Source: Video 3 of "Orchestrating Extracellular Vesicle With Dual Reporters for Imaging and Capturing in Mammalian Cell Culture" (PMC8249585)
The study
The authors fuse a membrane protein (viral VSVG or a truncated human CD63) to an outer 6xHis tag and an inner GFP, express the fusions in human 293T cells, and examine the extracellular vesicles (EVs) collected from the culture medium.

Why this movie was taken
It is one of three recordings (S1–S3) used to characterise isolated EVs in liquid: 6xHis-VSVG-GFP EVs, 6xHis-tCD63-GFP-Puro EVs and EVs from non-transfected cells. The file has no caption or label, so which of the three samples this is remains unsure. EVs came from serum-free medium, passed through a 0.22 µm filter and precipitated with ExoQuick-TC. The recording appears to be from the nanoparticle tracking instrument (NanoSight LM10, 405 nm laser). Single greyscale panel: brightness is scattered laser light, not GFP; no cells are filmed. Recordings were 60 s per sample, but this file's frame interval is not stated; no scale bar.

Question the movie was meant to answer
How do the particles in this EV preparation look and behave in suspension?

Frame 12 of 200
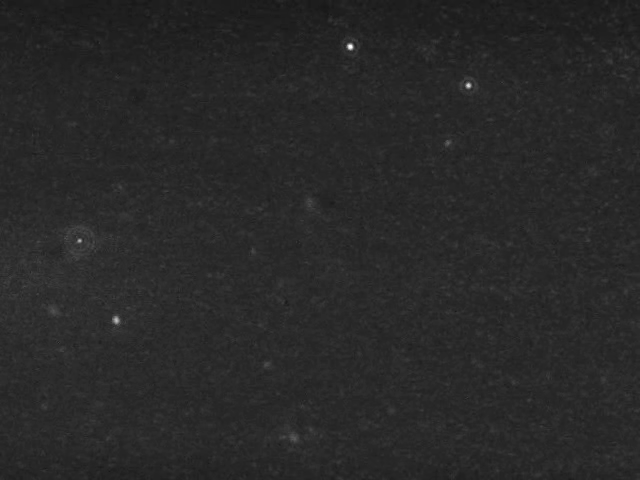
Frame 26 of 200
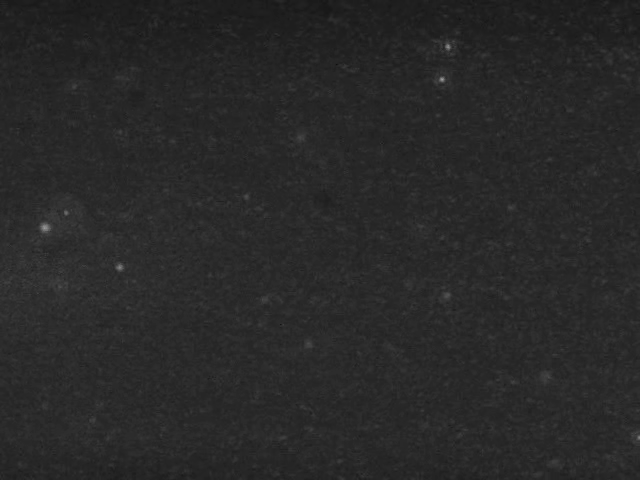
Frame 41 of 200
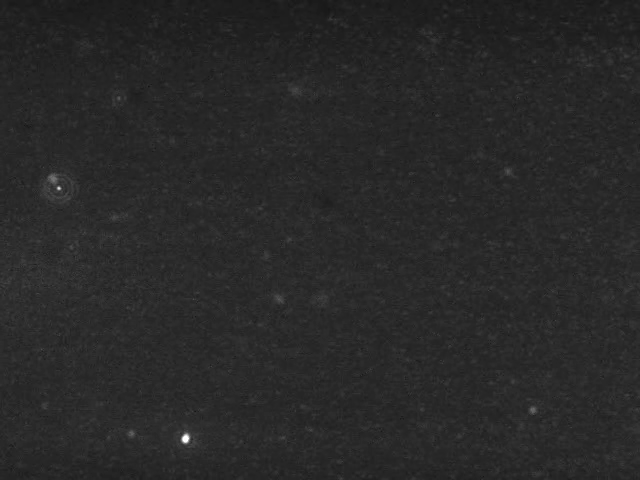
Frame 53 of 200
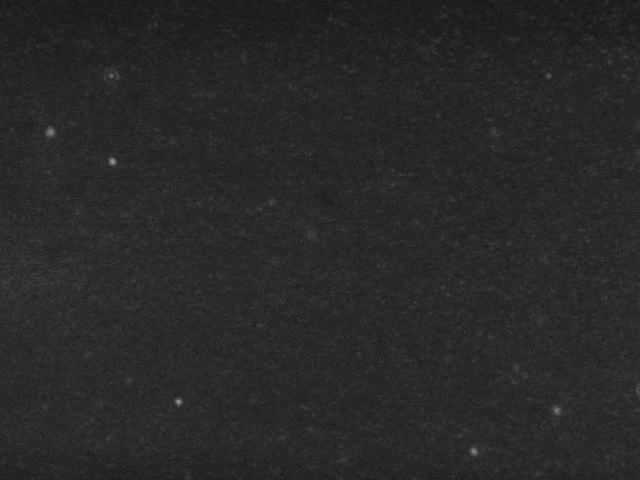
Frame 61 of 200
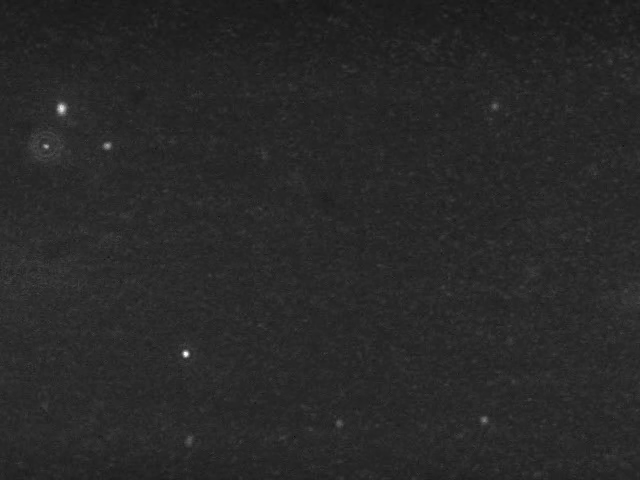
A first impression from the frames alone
Flicker repeats at the same levels along the flow in several particles, suggesting fixed light stripes across most of the field. Seen by eye: the early inner neighbour (frames 12, 18, 23, 29), the lone particle (69, 74, 80, 86) and a compact particle on the far flank (143, 148, 154, 165) are bright, dim, bright and dim at closely similar distances along the flow, although they are separated by much of the field width and by over 100 frames. The late compact particle (154-199) adds a partly matching sequence. The far-flank particle does not keep a common 12-frame clock with the others, which argues against pulsing laser power. Inference: stationary stripes, perhaps interference fringes or beam structure, cross the whole field. This extends the notes, which placed the dimming at one or a few levels. If right, flicker rate reports speed across the stripes rather than vesicle rotation, and tracking software would cut tracks and undercount weak vesicles in dark stripes.

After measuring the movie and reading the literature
Drifting vesicles flicker through fixed uneven laser light
In one recording, drifting vesicles brighten and dim according to where they are rather than when they are filmed, which points to fixed unevenness in the laser light and not to vesicle behaviour.

What cannot be tested comes first: no beads, no still sample and no depth scan were filmed, so the optical cause is inference. The pattern also failed a held-out test in one companion movie.

The vesicles are carried up the frame at about 4 px per frame and brighten and dim as they go. Does the flicker belong to the vesicle, the clock or the place? I followed particles through all 200 frames, removed slow trends and compared tracks.

In Video3, place wins. A profile learned from one half of the recording predicts the other half: 31 of 35 tracks correlate positively, mean r 0.41 and 0.42, against shuffled maxima of 0.13 and 0.10. Agreement is as good 100-200 frames apart as for simultaneous passages, and brightness aligned by frame number gives 0.003. The pattern does not drift, and the empty background carries a faint match. This argues against pulsing laser power and makes rotation an unlikely source of the shared part. Rotation may still contribute to what is not shared. The relation of flicker rate to speed is significant only in Video3 (13 tracks), not in the companions, and Video1 partly contradicts it, so 'flicker reports speed' is not established.

The first reader's detail is partly right. Three of four named particles agree (0.72 and 0.88 with the lone one), all on the left; the far-flank one does not (-0.05). Left and right agree at the top (0.42) but not in the middle (0.03), and right-side particles disagree at the bottom (-0.15, six pairs). 'Stripes across most of the field' is therefore too wide. A pattern that changes with depth would fit, and Video1 favours it (p=0.002), but Video3 does not.

The companions are weaker. Both exceed in-sample nulls, but held-out Video1 gives 13/18 (p=0.007) and 10/19 (p=0.06), and Video2 6/11 and 10/22, no better than chance. I therefore do not claim it for the instrument in general.

In Video3 light falls about threefold at dark places (23 of 27 tracks, p=0.006). Loss of detection is inconsistent among movies, so undercounting is unproven.

The paper reports only 'typical Brownian motion', unquantified. Figure 4 and the two supplements do not show the effect. The nearest paper opened, PMC5036154, already says that illumination profile makes single-particle scattering vary; PMC3760643 names beam alignment and optical wear as NTA variables. What is left is one measured example of an illumination artefact, whose fringe origin is unproven.

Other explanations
- Pulsing laser or camera gain: frame-aligned r 0.003±0.027 in Video3; frame mean stays 39.7-41.8. <0.02. Video2's 0.049 is about 1.8 null sd, so a weak clock there is not fully excluded.
- Vesicle rotation: predicts private clocks, not held-out agreement in 31/35 tracks. About 0.05 as main cause of the shared part; it was not tested for the unshared part, where it remains possible.
- Motion in depth or focus: could produce the unshared part and weaken agreement; about 0.05 for the shared part.
- Aliasing: excluded by using every frame.
- Tracking artefact: nearby duplicate pairs removed, signal stays 0.271; dips visible in raw counts, about 10,000 to 700-1,000. About 0.03.
- Broad beam envelope: reduced by a 35 px high-pass, but the strong agreement at the top of the field may retain some. It does not explain repeated maxima about 45 px apart. About 0.05.

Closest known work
Nearest opened: PMC5036154. It states that particles moving relative to the illumination profile show large scattering/fluorescence intensity variations. Same principle; no fixed striped pattern in an NTA recording in the passages read.
PMC3760643 (opened passages): EV NTA protocol; alignment, beam depth and wear of the optical flat cause variability. No stripes or flicker in those passages.
PMC8478152 (opened passages): convection in light-sheet NTA shortens residence and shifts sizes; not fringes.
PMC10912601 (opened passages): deliberately structured light to read particle shape from fluctuations.
PMC6201793 (opened passages): NTA/DLS review; no illumination pattern in passages returned.
Not opened, search listing only: PMC11236984 (fringes in TIRF illumination), PMC12013214 (laser Doppler anemometry).
Left as new: only the measured positional pattern in this one recording.

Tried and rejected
- First tracker: 15 tracks, score 0.177, null max 0.180, p=0.007; replaced.
- Near pairs should agree best if stripes are simple; with the first tracks, pairs <30 px apart did not (r -0.11, 4 pairs).
- Stripe drift: no gain in Video3 (0.291 vs 0.288); Video2 0.116 at -0.25 px/frame vs 0.095, not convincing.
- One pattern for all movies: Video3 to Video1 r 0.19 at zero lag (null max 0.05±0.02), but Video2 matches only with 24-30 px shifts.
- Focus as the reason for disagreement in Video3: not supported. Speed as a depth proxy: no clear effect.
- Threefold dimming: Video3 23/27, p=0.006; Video2 17/19, p=0.021; Video1 5/8, p=0.077.
- Undercounting: dark-minus-bright detection in my tracker -0.12 with tilt (p=0.078) or -0.19 without (p=0.025) in Video3, -0.15 in Video2 (p=0.041), +0.14 in Video1, the wrong way. Tracks were pre-selected for completeness; commercial counts untested. Not claimed.

